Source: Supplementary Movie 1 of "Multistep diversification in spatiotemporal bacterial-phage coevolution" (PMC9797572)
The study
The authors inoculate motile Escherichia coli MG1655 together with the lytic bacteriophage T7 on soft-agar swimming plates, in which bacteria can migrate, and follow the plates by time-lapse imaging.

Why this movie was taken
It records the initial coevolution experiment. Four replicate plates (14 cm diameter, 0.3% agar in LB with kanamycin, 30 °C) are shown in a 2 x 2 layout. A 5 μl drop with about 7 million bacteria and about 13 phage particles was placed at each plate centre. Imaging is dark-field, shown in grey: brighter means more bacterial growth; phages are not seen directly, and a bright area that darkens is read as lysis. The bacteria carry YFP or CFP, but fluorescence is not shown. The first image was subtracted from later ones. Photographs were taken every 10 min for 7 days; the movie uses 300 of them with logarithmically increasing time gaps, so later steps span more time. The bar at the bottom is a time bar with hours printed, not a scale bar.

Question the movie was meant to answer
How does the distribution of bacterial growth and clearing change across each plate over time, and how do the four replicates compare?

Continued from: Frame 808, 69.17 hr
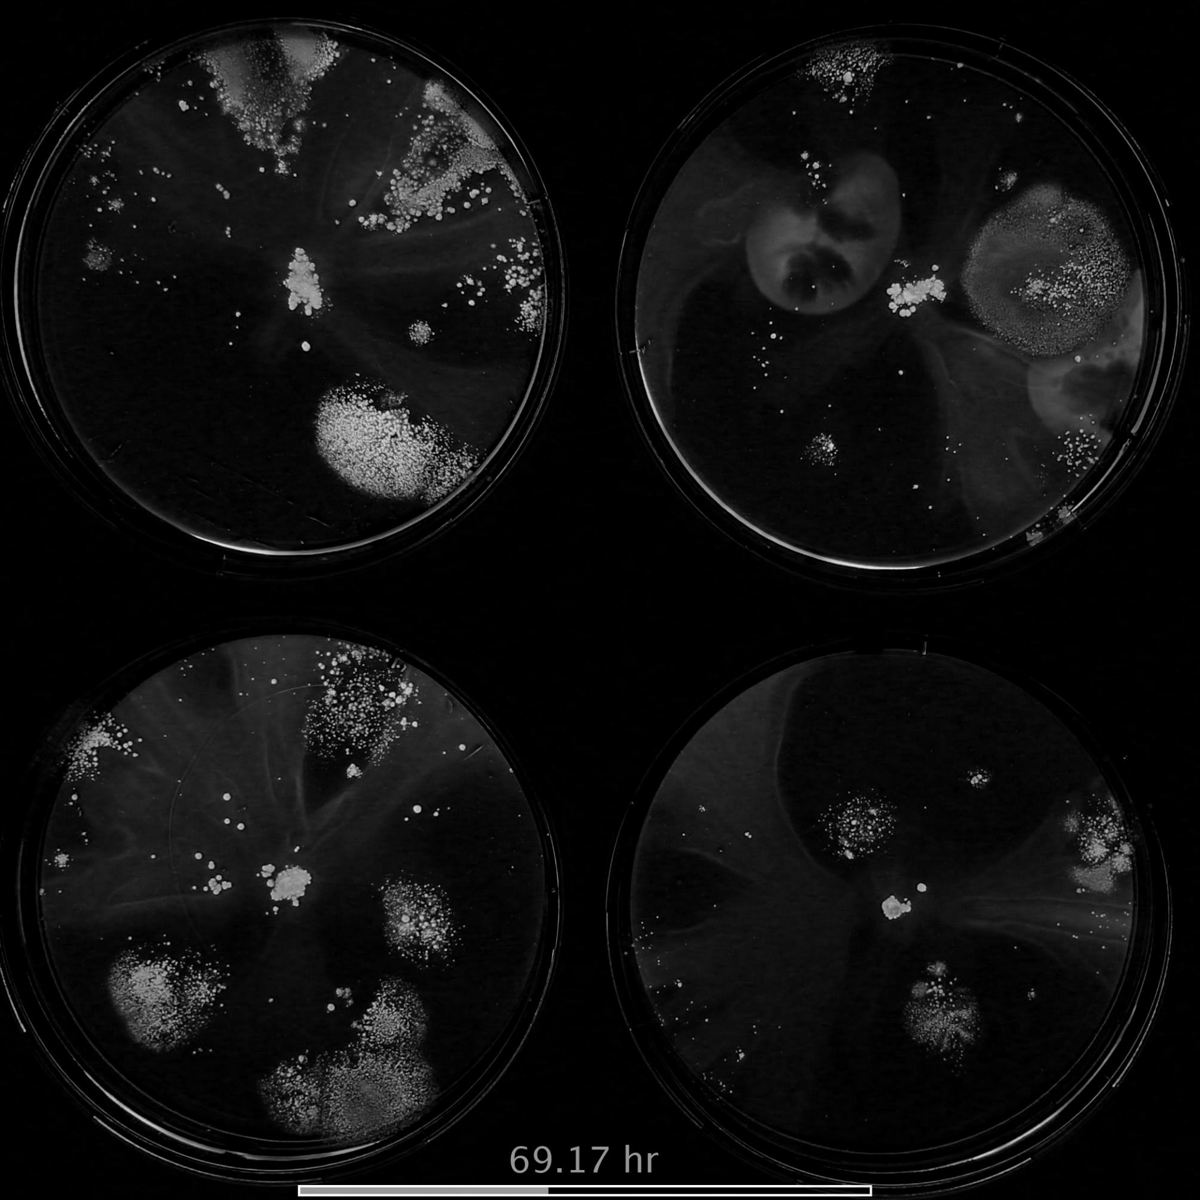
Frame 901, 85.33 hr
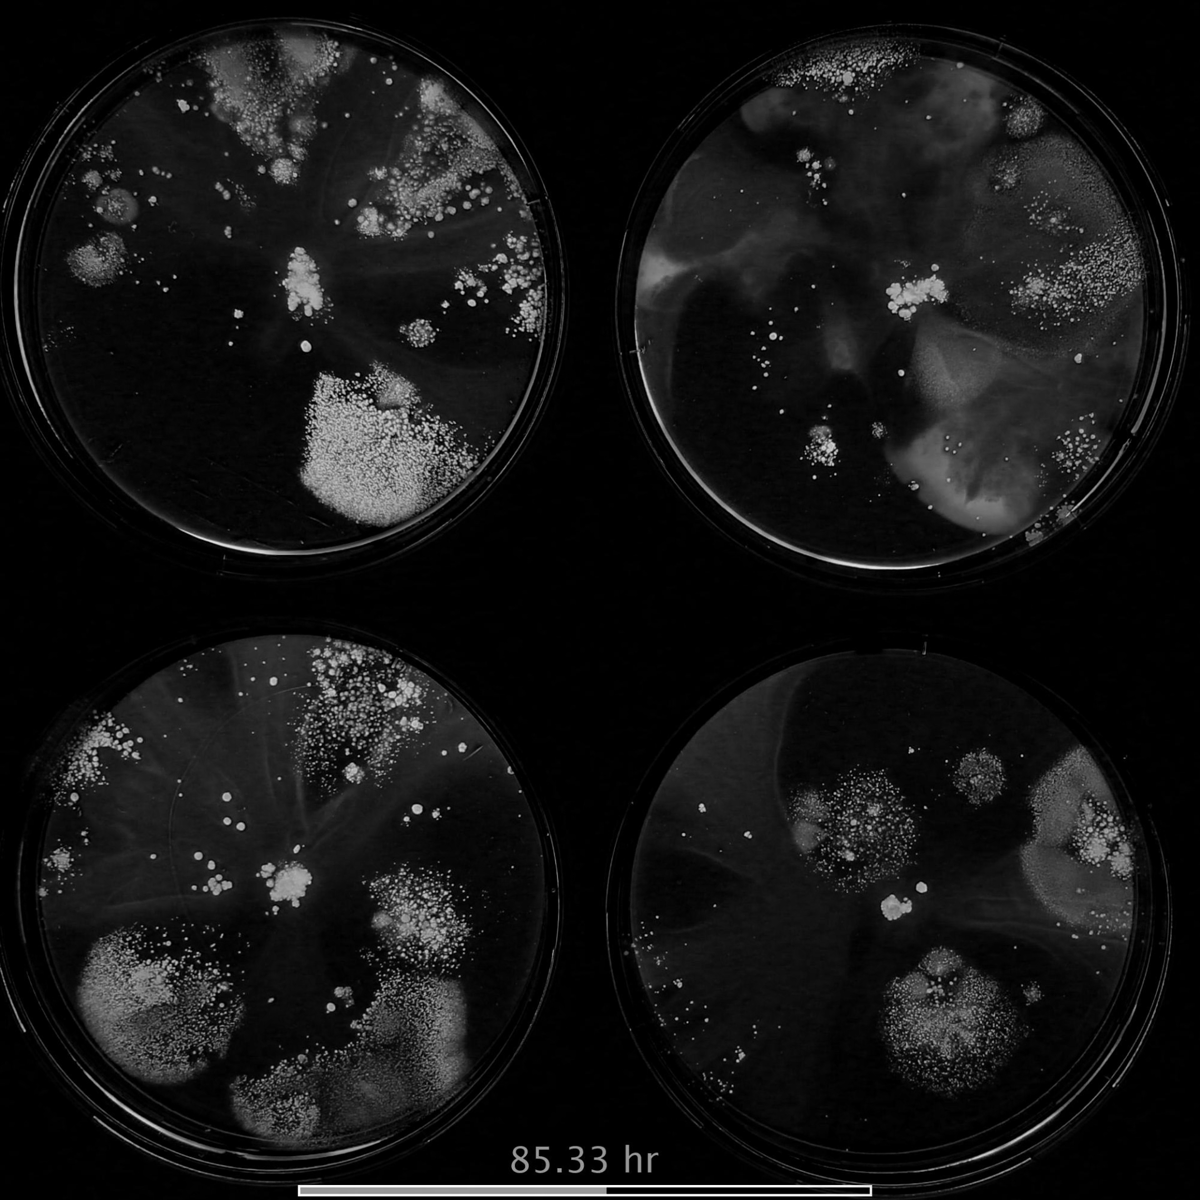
T7 keeps breaking the fast swarms from within, while better-protected bacteria spread slowly on all four plates. In the upper-right plate, the holes in the near-centre swarm enlarged and joined by about 74 hr, leaving separate fragments. One narrow fragment reached the wall at roughly 2 mm per hour; another faded to a wisp. Part of the second swarm also survives as an outward fan with a ragged inner edge. A lead over the phage, rather than heritable resistance, could explain these escapes.

The large granular disc there reached the wall, but its haze dimmed while many compact colonies remained. This qualifies my claim that granular patches do not clear, and supports lysis of susceptible swimmers around resistant colonies, although nutrient exhaustion could contribute. A new finely granular wedge grows from the disc's rim, below the central clump, over ground lysed earlier.

Elsewhere, patches advance about 0.2-0.6 mm per hour, often furthest into unused agar. In the lower-right plate, now catching up, finely granular, hole-free lobes spread from a wall cluster at about 0.7 mm per hour and merge, possibly a resistant lineage that still swims weakly. Central clumps widen by well under 1 mm.

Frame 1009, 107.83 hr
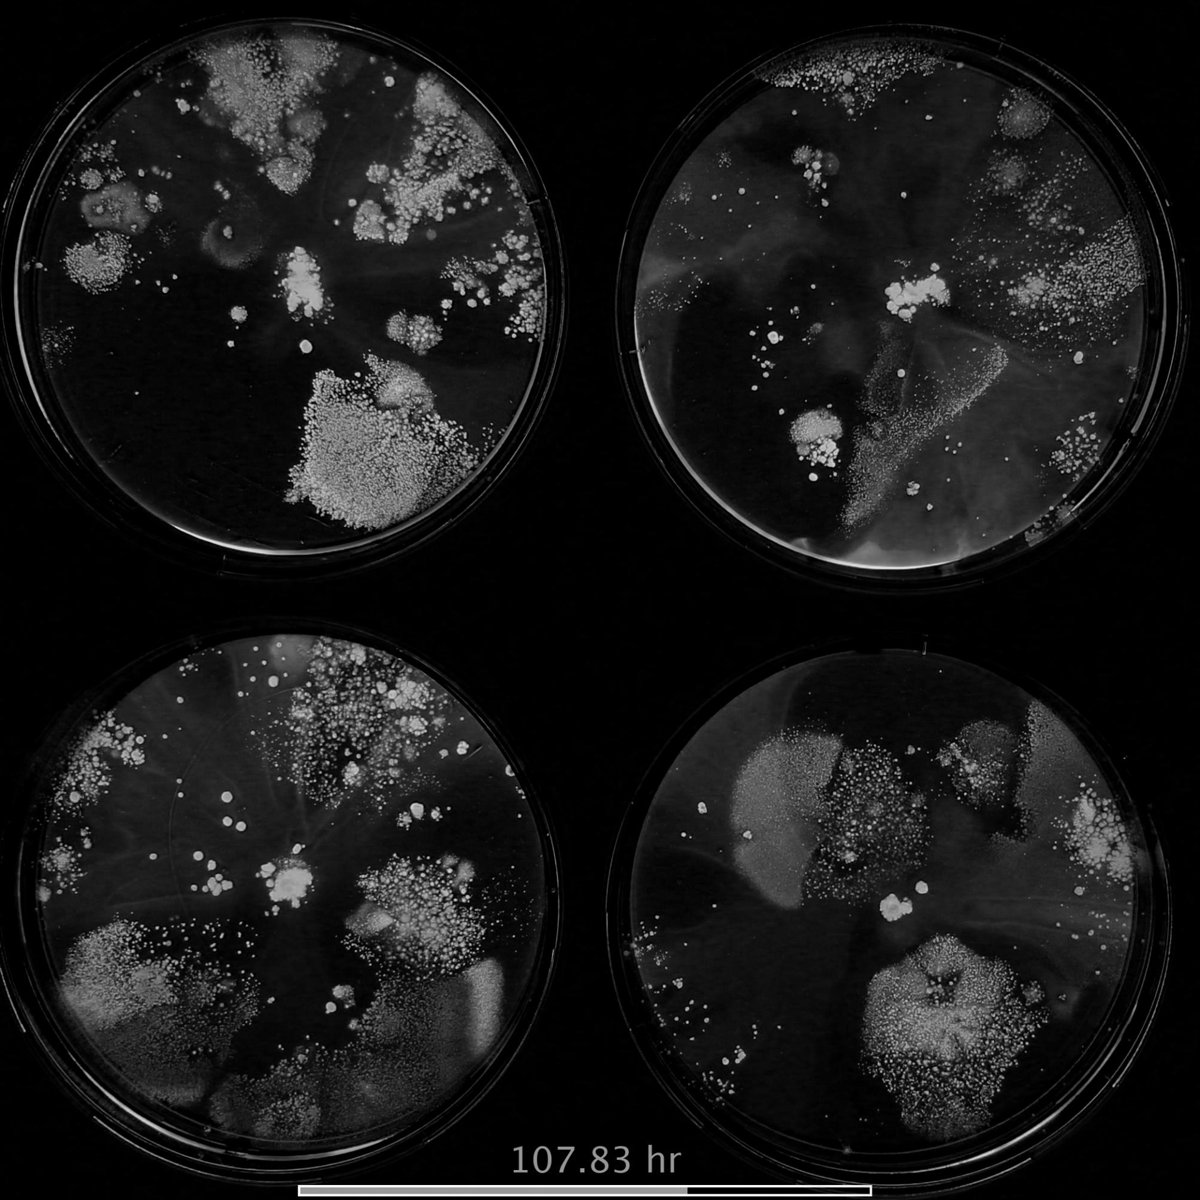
T7 probably clears the last fast swarm, leaving bacteria that spread more slowly. In the upper-right plate, the outward fan reached the wall by about 88-92 hr and ran along it, then was eaten back from its inner side to a thin remnant. The finely granular wedge below the central clump extends by nearly 40 mm along the border between cleared ground and unused agar, partly by joining growth around a small colony there and latterly at about 1 mm per hour. Nutrients there may favour it.

The lower-right wall growth lost the bright margin of its lower half by about 103 hr, while a fainter haze spread from it toward the centre, so it is unlikely to be uniformly resistant. Its other arm persists along the wall. In the same plate, a new crescent has grown from the flank of a granular patch at about 0.8 mm per hour without holes, perhaps a more motile, better-protected variant.

In the lower-left plate, a dense front advances at about 0.4 mm per hour while the haze behind it thins around persisting colonies. Lysis of a susceptible fraction is likely, though starvation may contribute. The upper-left granular disc nearly stalls, and the central clumps widen by well under 1 mm.

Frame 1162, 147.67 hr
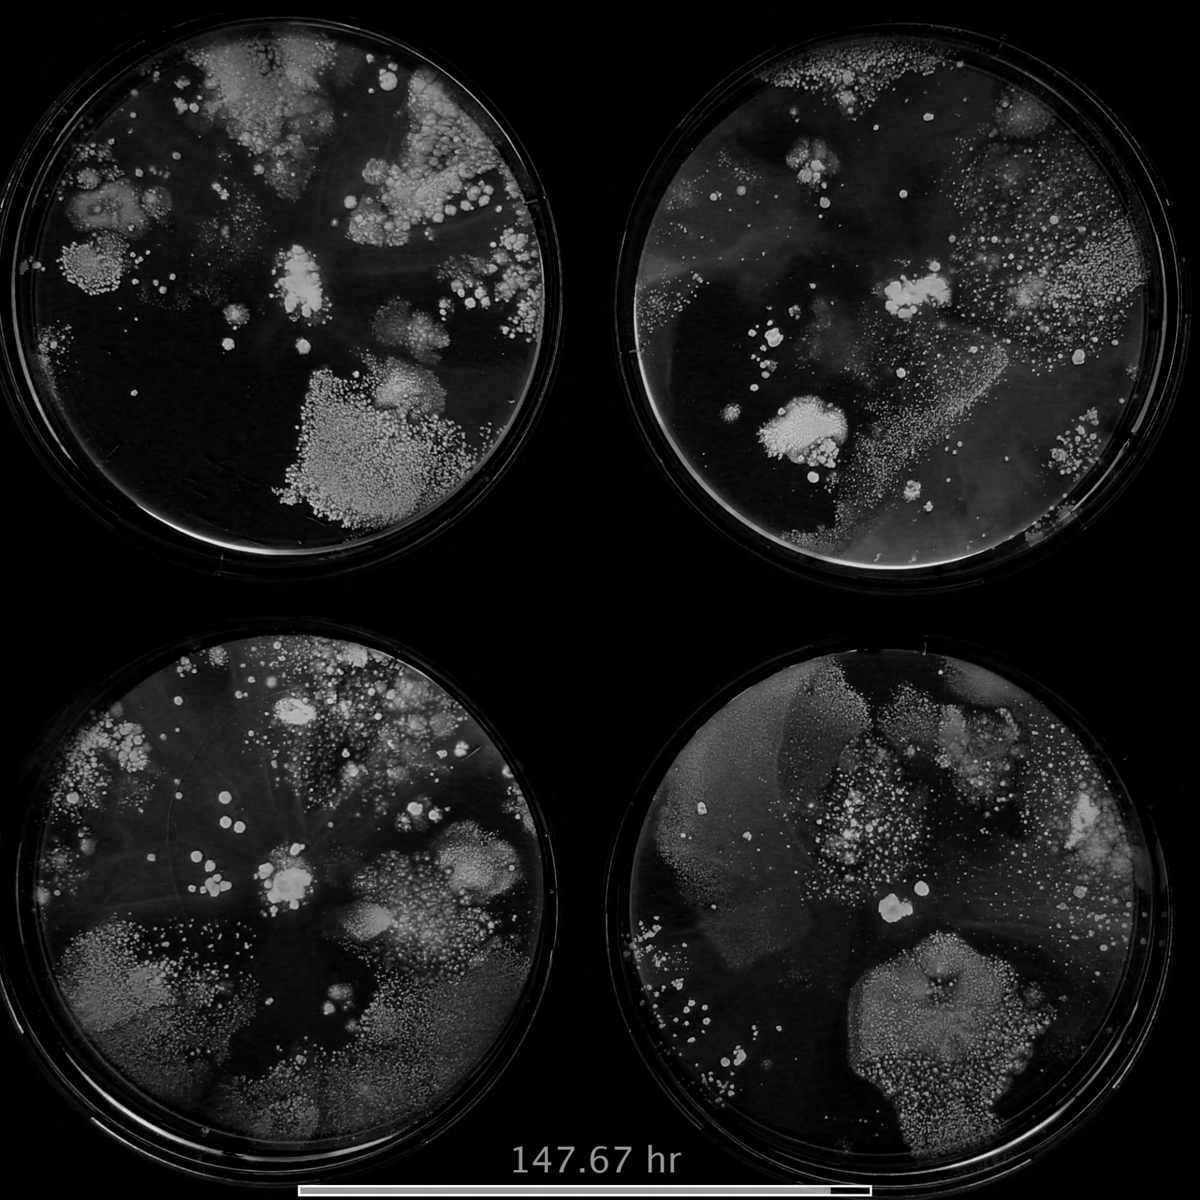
The last dense, smooth fronts thin or disappear, probably through T7, while slow or non-motile bacteria hold most of the occupied ground. In the lower-left plate, the dense front at the wall shrinks and is gone by about 133 hr, leaving a granular lawn.

The lower-right crescent advances about 20 mm, averaging 0.5 mm per hour, and reaches the upper wall. From about 120-126 hr it dims beside the granular patch and then at its lower end, leaving a speckled outer margin, and after about 134 hr much of its body loses about a third of its brightness. My better-protected variant was therefore probably only partly protected, or a mixture from which T7 removes susceptible cells. Nutrient exhaustion could contribute, and the dim strip's sharp edge follows an older ground boundary, so local history matters.

In the upper-right plate, a compact clump widens by over half, dense and hole-free, suggesting resistant growth with little motility. In the lower-left plate, a dense round patch expands from the flank of a granular one at about 0.2-0.3 mm per hour. The upper-left granular disc and all central clumps barely spread, so resistance, if present, seems to cost these lineages their reach.

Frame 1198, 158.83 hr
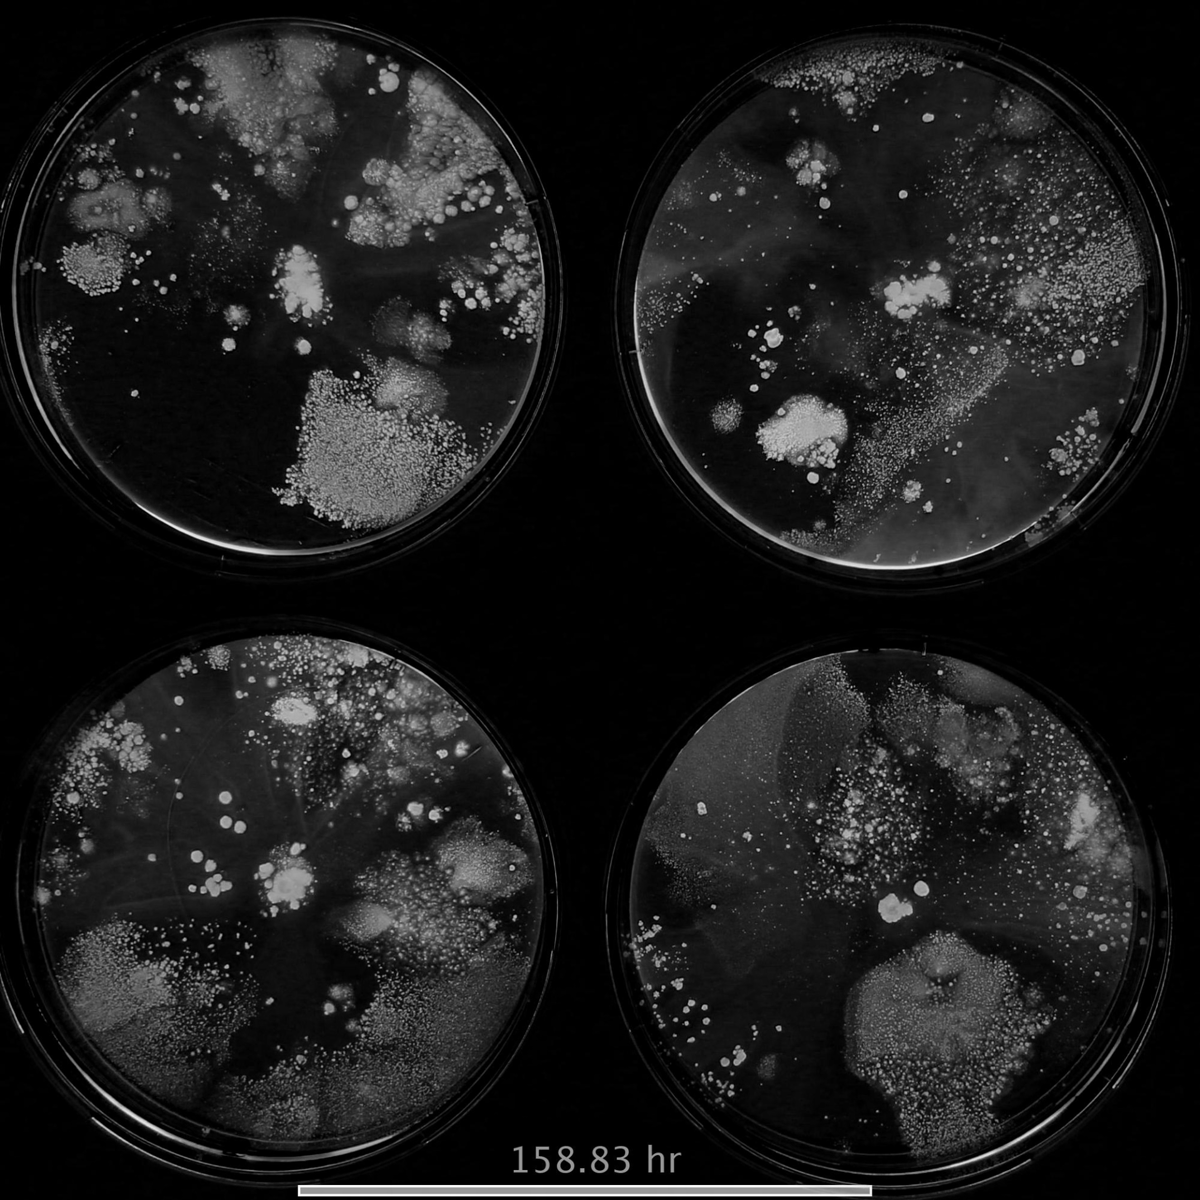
The four populations have nearly settled: most bacteria now neither advance nor clear, and the main loss is in the last broad swarm. In the lower-right plate, the crescent dims by about a tenth over most of its body and by nearly a third at its lower outer end, while its speckled margin creeps to the wall and persists as fine grains on darker ground. T7 is probably removing susceptible cells and leaving protected microcolonies, but the fade is gradual and lacks expanding holes, so starvation or cell death may contribute more than in earlier collapses.

A few lineages still grow. In the upper-right plate, a small colony beside the large clump widens from roughly 4-5 to 8 mm, an edge advance under 0.2 mm per hour. In the lower-left plate, a dense round patch advances toward the wall at about 0.2 mm per hour, and a small faint patch enlarges near the lower-left wall of the lower-right plate. All lie beside open ground, where nutrients may remain. The central clumps and most granular patches hold.

The replicates thus share boom, lysis and slow regrowth, but differ in where and when survivors established, consistent with chance founders. Resistance remains inferred.

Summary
Motile *E. coli* spread by growth and chemotaxis, while T7, which cannot swim, spreads through infected hosts and diffusion. From 0 to 2.5 hr the bacteria formed expanding patches; their interiors then dimmed and their rims broke, probably from lysis. The rims were gone by about 4.7 hr. Clusters regrew from about 7.5-8 hr, fused, and swarmed outward at roughly 3-4 mm per hour. Dark wedges had split these swarms into fans by 19.17 hr. Most fans reached the walls and cleared by about 30-36 hr, so many of their cells were still susceptible or had only outrun the phage.

Compact clumps at the centres and hundreds of small colonies then persisted. Later fast swarms, in the upper-right plate, repeatedly arose and collapsed, while granular patches mostly spread below 1 mm per hour. By 158.83 hr colonies and granular lawns held most occupied ground. The survivors are probably T7-resistant, often with reduced motility, but neither trait was tested directly.

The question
The movie answers this clearly for visible growth and clearing, but only partly for their causes. Growth begins at each centre (0 hr), becomes ring-like and breaks (2.5 hr), returns as wall-bound fans separated by cleared wedges (19.17 hr), then gives way to scattered colonies and granular patches (85.33 and 158.83 hr). All four plates share this sequence. They differ in fan number and direction, and in survivor position and timing: the lower-right plate had two main fans and lagged, and the upper-right kept fast swarms longest. Phage-free plates from the same study also form an early ring, but they refill, spread evenly and stay bright to about 33 hr, so the clearing before then depends on phage. Phage, resistance and nutrients are not seen, and that control does not cover later days, so late dimming could be lysis, starvation or both.

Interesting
1. Several fans at 19.17 hr carry a second bright band behind the front, clearest in the lower-left plate. Phage-free swarms also have a two-step front, but their inner step is the edge of a filled disc, so lysis behind it may sharpen the band here. Successive chemotactic bands could follow different attractants, as serine and aspartate do in other *E. coli* work. The bands are clear, the cause moderately likely. Test *tsr* and *tar* mutants without phage.

2. Granular patches advance as fields of separate colonies, with haze thinning between them (85.33 to 158.83 hr). Susceptible swimmers may sow resistant, poorly motile mutants before lysis. Moderate confidence. Sample along a patch, sequence lipopolysaccharide genes, and assay T7 sensitivity and swimming.

3. Late growth respects old boundaries: a granular swath in the upper-right plate follows the border of cleared ground, and the lower-right crescent dims along a sharp older edge. Earlier occupation may leave lasting differences in nutrients, debris or phage. Low to moderate confidence. Measure phage titre and amino acids across such borders, and inoculate marked resistant and susceptible cells there.

